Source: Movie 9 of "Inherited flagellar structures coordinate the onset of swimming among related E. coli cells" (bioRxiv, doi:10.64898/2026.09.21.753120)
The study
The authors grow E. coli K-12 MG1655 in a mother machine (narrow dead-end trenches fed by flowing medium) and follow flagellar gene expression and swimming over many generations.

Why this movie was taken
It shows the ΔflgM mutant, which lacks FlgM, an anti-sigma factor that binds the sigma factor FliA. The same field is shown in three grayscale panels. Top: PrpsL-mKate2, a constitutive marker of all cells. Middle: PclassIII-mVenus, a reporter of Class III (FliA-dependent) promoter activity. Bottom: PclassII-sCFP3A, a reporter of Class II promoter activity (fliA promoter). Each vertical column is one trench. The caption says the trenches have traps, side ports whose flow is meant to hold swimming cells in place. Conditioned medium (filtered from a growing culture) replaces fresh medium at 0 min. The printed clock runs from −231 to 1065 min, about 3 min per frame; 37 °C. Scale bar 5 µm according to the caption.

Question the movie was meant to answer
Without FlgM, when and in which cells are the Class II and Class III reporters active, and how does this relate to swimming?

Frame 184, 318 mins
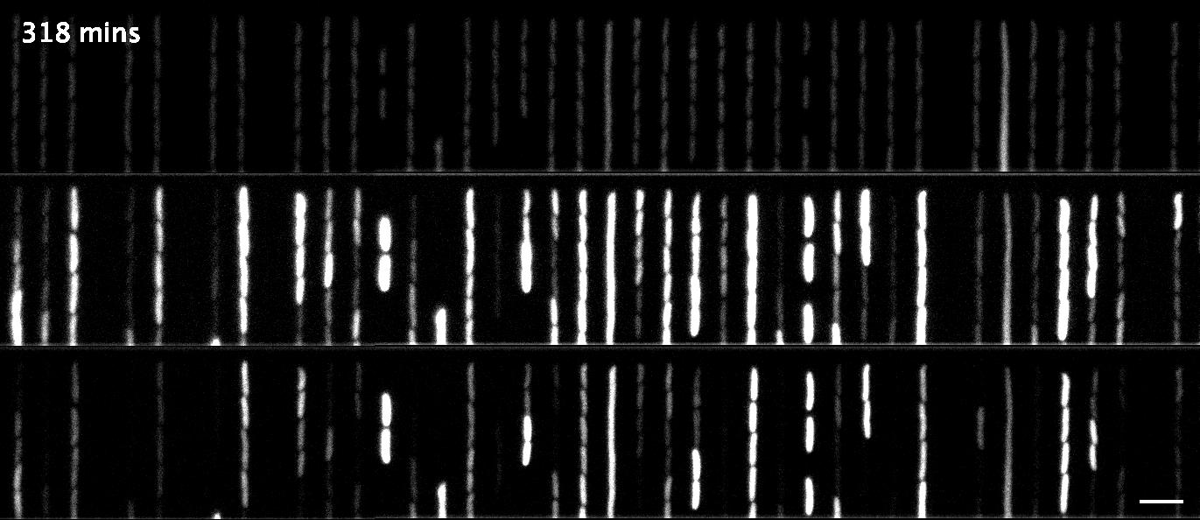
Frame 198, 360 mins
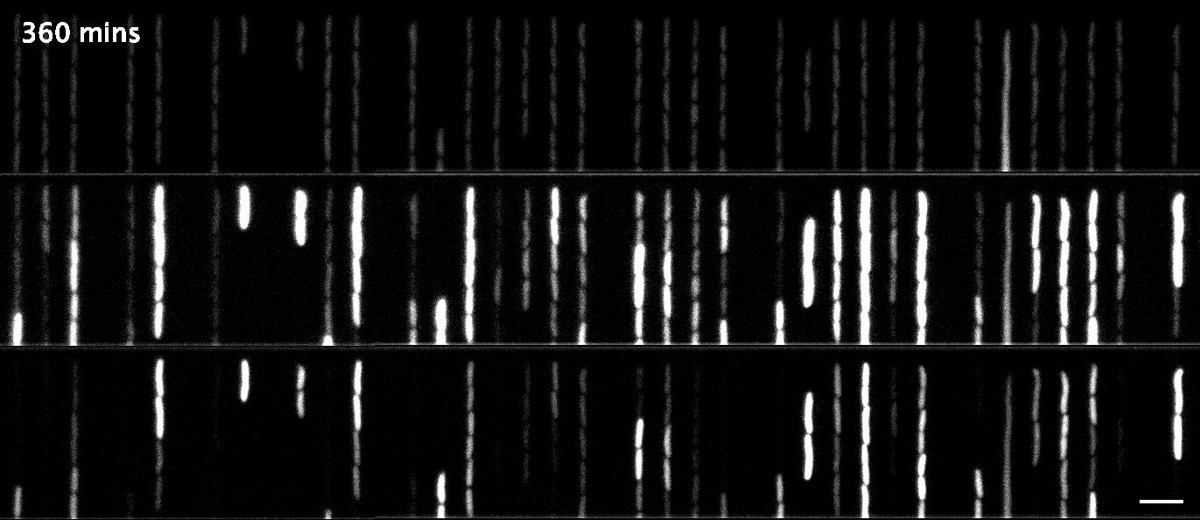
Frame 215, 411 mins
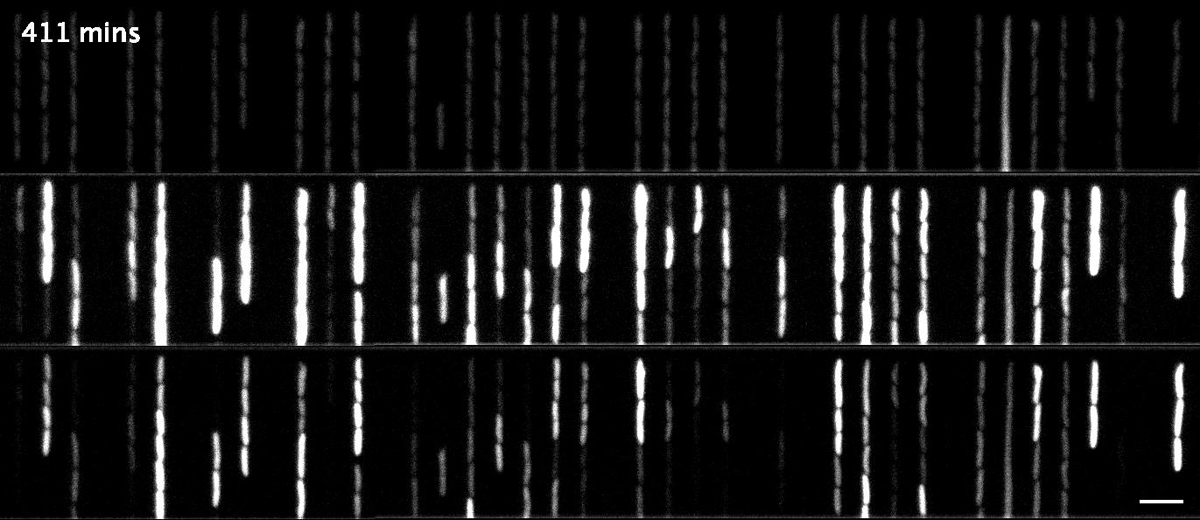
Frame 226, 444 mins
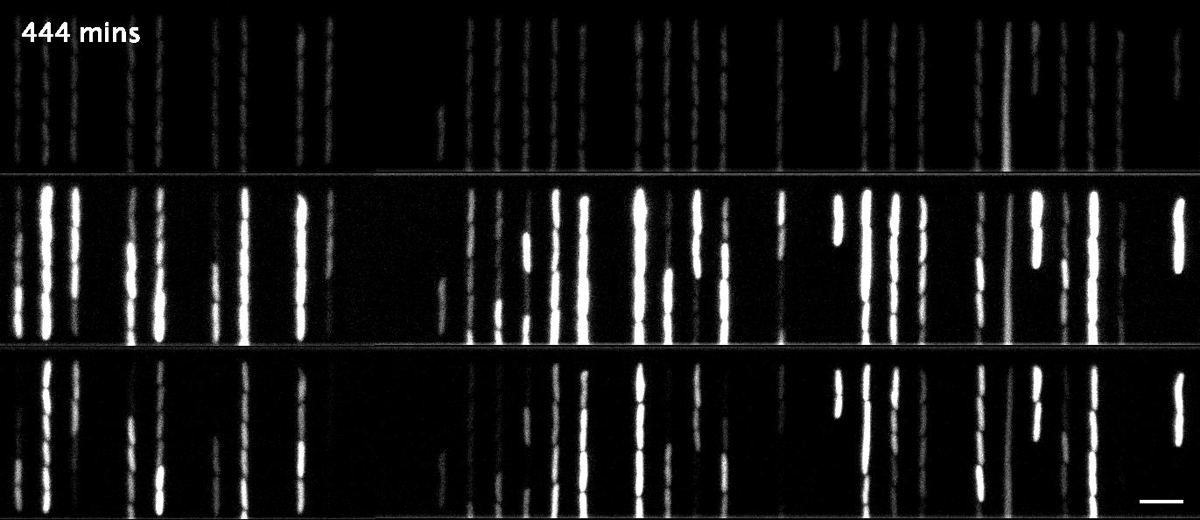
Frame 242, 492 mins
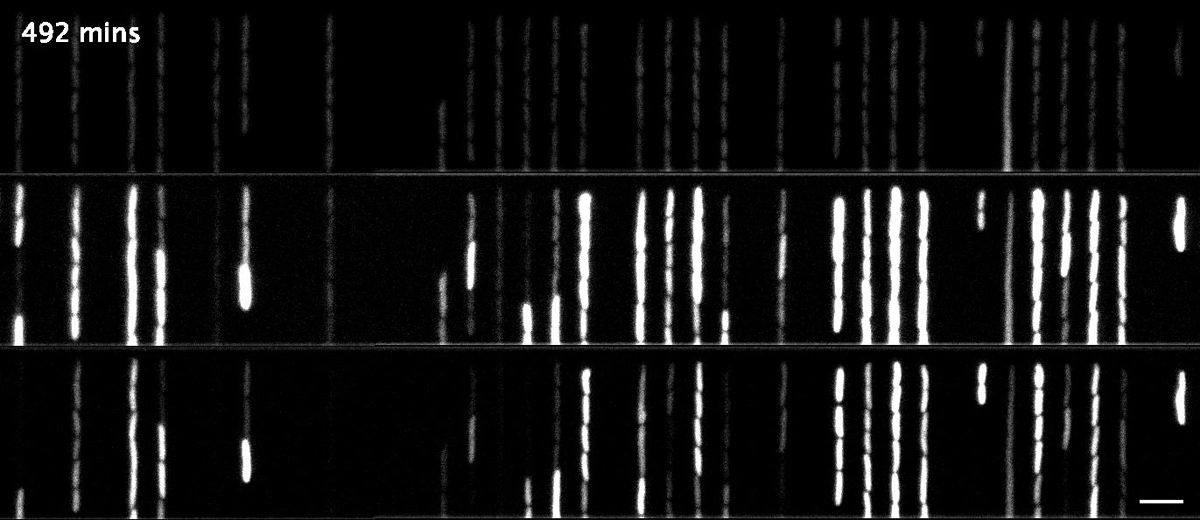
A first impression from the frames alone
One lineage holds strong Class II with weak Class III for many generations, and the mismatch seems to arise during the movie. Seen: the file is intense for sCFP3A but only modest for mVenus at 435-582 and 723-864 min, and again in one cell at 1065 min. Other lineages with similar sCFP3A have near-saturated mVenus. The same trench looked ordinary at 138-174 min, with mVenus stronger than sCFP3A. At 318-324 min one mid-file cell already has clear sCFP3A while mVenus is dim along the file. Known: without FlgM, FliA should act as soon as it is made. Inference: a mutation or stable state arose between about 174 and 318 min. It may lower FliA activity, translation or stability, damage the Class III reporter, or raise Class II promoter output alone. Both reporters switch off after 891 min, so FlhDC control seems intact.

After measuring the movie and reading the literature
One bacterial lineage lastingly dims one flagellar reporter
In 1 of 38 measurable trenches of E. coli lacking FlgM, a lineage that at first matched its neighbours lost most (roughly 65-90%, depending on the measure) of its late-gene (Class III) reporter signal relative to its early-gene (Class II) signal and stayed that way for about 20 generations; the cause was not tested, but a changed reporter plasmid is the likeliest.

What was not tested comes first: nothing was sequenced, and no measurement here identifies the lesion. This is one lineage in one trench of one movie, and the other movies opened cannot show a repeat.

Without FlgM, FliA should drive Class III as soon as Class II is on, and in 37 of 38 measurable trenches mVenus (Class III) and sCFP3A (Class II) keep to one relation. The trench at x=980 does so before 200 min, with a production ratio of 2.4 against 2.6 elsewhere. From 318 to 1056 min, 2,153 of its 2,603 sCFP3A-bright pixels fall below a line crossed by 25 of 49,295 pixels elsewhere after 100 min. After 600 min the ratio is about 0.4 against about 2, and 24 of 25 bins lie below the others' 1st percentile. The first reader's observation holds. The loss is about fivefold by production, tenfold at low sCFP3A and only threefold at bright levels where normal mVenus saturates.

Display gain is steady, sCFP3A hardly leaks into mVenus in the wild-type movie, and the file is continuous at its closed end.

The change is gradual. Bins below the 1st percentile number 2 of 5 at 300-420 min, 5 of 9 at 420-500 and 4 of 5 at 500-600. These are production rates, so dilution of old mVenus does not explain the delay. Ratio fluctuations elsewhere are forgotten in one or two generations.

Both reporters sit on one pSC101 plasmid. A reporter lesion spreading among its copies fits the gradual loss and the undiminished sCFP3A; I put it at 62%. Against it, the spread between branches is no larger during the mixed period than after it, and mVenus is never abolished.

Weaker FliA (about 18%) remains possible. The Class II reporter carries a FliA-driven promoter and did not weaken. The trench also lost several cells at once at 477 and 627 min. Of 74 such losses across 39 trenches, 72 came from cells expressing Class II, so they look like swimming, which needs FliA; but only one falls in the fully shifted phase.

The paper's ΔflgM figures, 4, S9 and S10, do not show the lineage, and the text states that nearly all Class II pulses activate Class III. Sorting of a new allele among gene copies is known (PMC5839593; PMC10399855). What is left is one natural example, and a caution that such a lineage would be counted as Class II pulsing with weak Class III. Sequencing the plasmid and fliA would decide.

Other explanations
(a) Chromosomal change lowering FliA activity, translation or stability, about 18%. For: heritable, Class III only; a delay over several genome copies could also give a gradual onset. Against: the Class II reporter includes the FliA-driven fliA promoter yet sCFP3A does not fall; two multi-cell losses of the swimming-linked type. Not excluded.
(b) Heritable non-genetic state, about 10%. Against: in other trenches ratio residuals fade within one or two generations (r=0.50 at 8 min, 0.20 at 32, 0.03 at 128).
(c) Recombination turning Class III-mVenus into Class III-sCFP3A, a sub-case of the leading explanation. It predicts extra sCFP3A; production is not raised, though this trench has the longest closed-end sCFP3A run (558 min; next 474). Undecided.
(d) Raised Class II output with normal FliA, about 5%: mVenus is low even at low sCFP3A.
(e) Bleed-through, display scaling or replacement by a neighbour, about 5%: checks.

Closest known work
Nearest opened: PMC5839593 (passages). Engineered chromosomal YFP repair in E. coli followed in single cells; mutants sort over generations because of several genome copies, and plasmid mutations are said to behave similarly. Same: gradual, lineage-borne change of reporter brightness. Different: induced, chromosomal, gain of signal. Left as new: only one spontaneous Class III/Class II reporter split caught in a live ΔflgM lineage.
PMC10399855 (passages): drift of a new allele on a multi-copy plasmid (about 15 copies), population level.
PMC4542544 (passages): YFP-CFP recombination in viral transfer into human cells, not seen with transfected plasmids; analogy only.
PMC9526072 and PMC4183435: abstracts only.

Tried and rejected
Bleed-through as the source of residual mVenus. Saturation as the cause: the wing estimate agrees in direction but is noisy (r=0.77). Curve shape to separate weak FliA from a weak reporter: not decisive. Branch spread as evidence for plasmid sorting: came out neutral. My earlier reading that later branches returned to normal: narrowed, since 3 of 14 bins at 300-500 min fall within the other trenches' central range (above their 5th percentile) and each rests on few points. Mirror-image lineage in Movie 4: the x=320 cluster is a filament that brightens in red too. The fading, non-dividing filament x=1007 also lay off the curve at 200-500 min; unresolved and excluded from comparisons. Low pixels at x=1147 lie before 123 min at the scale bar and vanish when restricted to after 100 min.

